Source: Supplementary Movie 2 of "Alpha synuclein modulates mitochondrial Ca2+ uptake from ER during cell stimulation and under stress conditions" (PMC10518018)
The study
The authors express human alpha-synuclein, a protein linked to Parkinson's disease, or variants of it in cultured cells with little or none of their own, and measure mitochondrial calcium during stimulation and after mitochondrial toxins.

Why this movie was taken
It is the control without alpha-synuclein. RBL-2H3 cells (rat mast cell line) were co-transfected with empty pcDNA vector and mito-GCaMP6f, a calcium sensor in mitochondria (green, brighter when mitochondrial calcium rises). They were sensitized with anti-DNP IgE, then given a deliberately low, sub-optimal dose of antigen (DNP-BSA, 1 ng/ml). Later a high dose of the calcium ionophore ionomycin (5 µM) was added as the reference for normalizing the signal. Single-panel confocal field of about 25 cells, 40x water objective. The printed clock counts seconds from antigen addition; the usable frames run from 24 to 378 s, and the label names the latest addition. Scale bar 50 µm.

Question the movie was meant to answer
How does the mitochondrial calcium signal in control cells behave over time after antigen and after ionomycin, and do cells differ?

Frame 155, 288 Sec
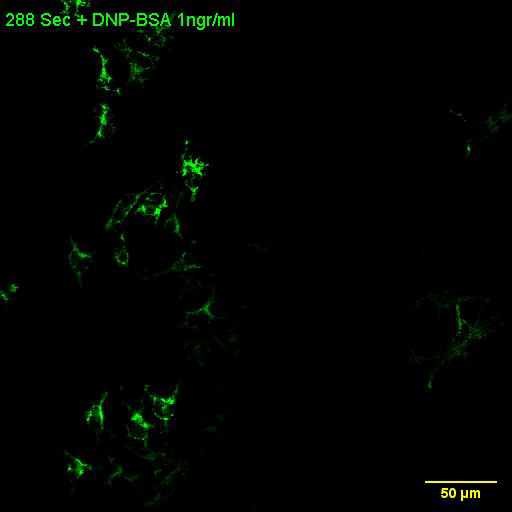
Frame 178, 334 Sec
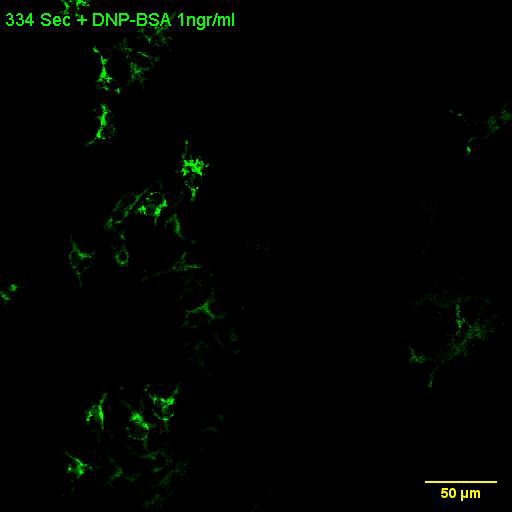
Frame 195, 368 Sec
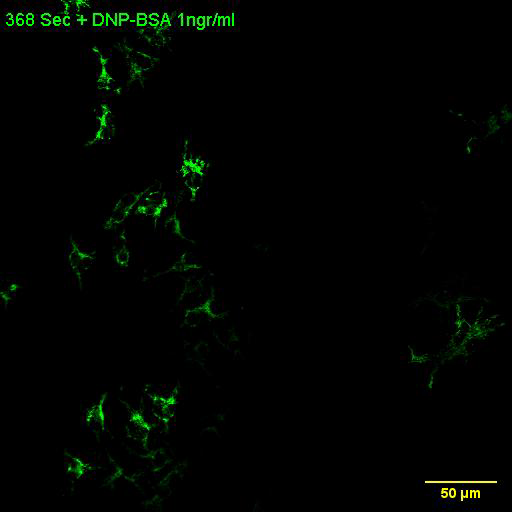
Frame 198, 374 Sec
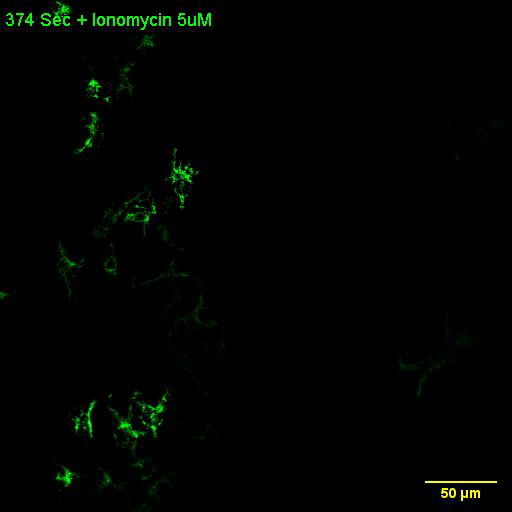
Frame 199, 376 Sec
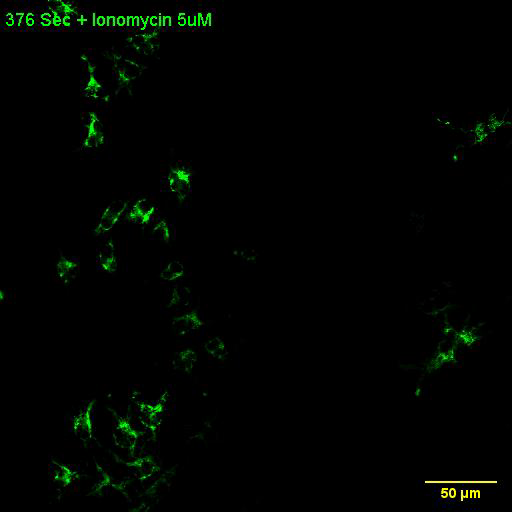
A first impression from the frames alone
A deliberately sub-optimal antigen dose already brings some control cells close to their ionomycin signal, while others barely respond. Seen: at 378 s strong responders in a comparable plane are within a few per cent of their 368 s level, whereas weak column cells are about six times brighter. The population mean therefore hides very different cells, and averaging could produce an apparent group effect simply by changing the fraction of responders. Inference: weak stimulation may recruit cells digitally rather than grade each cell's response. Sensor saturation could instead compress the strong cells. It matters because this movie is the low-uptake control.

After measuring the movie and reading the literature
Uneven responses real; movie and figure labels disagree
After weak stimulation some cells in this movie reach about 90% of their maximum mitochondrial calcium signal while neighbours barely respond, as the paper already reports, but the movie captioned "control" carries the trace the paper prints for alpha-synuclein cells, so one set of labels must be exchanged.

What could not be tested comes first: there is no lower-affinity sensor, no calcium-free minimum, and no sign in the pixels of which DNA the cells received.

A mast cell given barely enough antigen may ignore it, or may load its mitochondria almost as far as an ionophore can drive them. Both kinds are in this field. I registered the movie across the ionomycin shift and used the settled plateau. The 11 strong regions checked change by 0.97-1.16; two cells in the weak column rise eight- to nine-fold. Of 22 valid regions, 12 pass 70% of their ionomycin signal, 3 stay under 10%, and 7 lie between 20 and 60%. Display clipping does not produce this.

The source paper already reports it. It says RBL cells respond in a bimodal way, plots every cell, and tests the fraction responding instead of trusting the mean. "Digital" is too strong here: only 6 of 19 responding regions rise within 20 s, and the other movie has 10 of 25 intermediate regions. Sensor compression may sharpen the upper group. A different mitochondrial sensor still gives control cells from near zero to above 90%, though in calcium-free buffer.

What deserves attention is the label. The whole-field trace of Movie 2, captioned empty vector, reproduces the printed Wt-syn trace: r 0.999, residual 0.007 after scaling. Movie 1, captioned Wt-syn, reproduces the printed Control trace: r 0.997, residual 0.005. Crossed residuals are 0.095 and 0.026. Dips made by handling the dish, which carry no biology, match panel by panel. Some details do not fit neatly: a small resting offset for Movie 2, and a legend that says 5-7 cells where the whole field fits. Still, in 2 of 2 movies, caption and panel disagree.

Which one is wrong is inference. Movie 2 has 19 of 22 responders and Movie 1 14 of 25, the reverse of the captions' claims and nearer the Wt-syn group of Fig. 2a, so I lean to exchanged movies (0.65). Two things speak against this. The paper finds a higher resting signal with Wt-syn, and Movie 1 has the higher one (0.17 against 0.10). And untreated controls elsewhere respond in about 70% of cells, so a strong control field is possible.

The group statistics are not challenged. But the claim that control cells approach their ionomycin signal should not rest on this movie until the original files, with construct names, are checked. Fig. 2a independently shows a few control cells above 0.9.

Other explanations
Panels 2b/2c exchanged, captions right (0.25): supported by the resting ratio and by strong controls in Fig. 5a,c; opposed by Fig. 2a averages and by Movie 1 then being a weak Wt-syn field.
Exchange introduced by publisher, repository or this task's file naming: part of the 0.65 branch; could not be checked, MOESM4 not openable by name.
No mismatch, chance resemblance (<0.05): opposed by stepwise shape and handling dips in both movies.
Sensor compression of strong cells (about 0.5 as a contributor): not tested in this movie. Against it being everything: 7 of 22 intermediate ROIs; Supp. Fig. 3, with another mitochondrial sensor (jRCaMP1b), still shows control cells from near 0 to above 90%, although in calcium-free buffer.
Strict all-or-none recruitment (0.2): opposed by 7 of 22 and 10 of 25 ROIs at 0.2-0.6; mixed ROIs may explain some.
Focus, drift, clipping as the whole cause: rejected.

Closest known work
PMC10518018 (opened; source): same cells, dose, assay; already reports bimodality and responder fraction. Left as new: only the caption/panel disagreement, a labelling matter.
PMC4133723 (opened, passages): per-cell antigen Ca2+ oscillations in RBL cells; same line and antigen, but 0.2 µg/ml in the passage read and no mitochondrial uptake.
PMC6597712 (opened, searched): alpha-synuclein in RBL-2H3; the calcium and ionomycin search hit only reference titles, no comparable assay found.
PMC5486644, PMC6769576 (abstracts only): alpha-synuclein at ER-mitochondria contacts, no antigen recruitment in abstract.

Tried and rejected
First segmentation took in burnt-in text. Second still counted two ROIs partly under the shifted mask; corrected from 24 to 22 ROIs. Single frame 378 s replaced by the registered plateau. Strict digital response and 'switch on within seconds' as a general statement dropped (6 of 19). 'Hold without decay' narrowed. My 0.85 that this field is Wt-syn lowered to 0.65 after opening Supp. Fig. 4 and Fig. 5. After free offset and gain Fig. 2c fits Movie 2 with RMSE 0.026, so the crossed fit is worse but not absurd; Movie 1 fits it five times better. Jumps at 8 s in Movie 1 are recovery from a pipetting dip. Stepwise plateaus not pursued: no cytosolic channel. Six literature searches found no closer mitochondrial single-cell study.

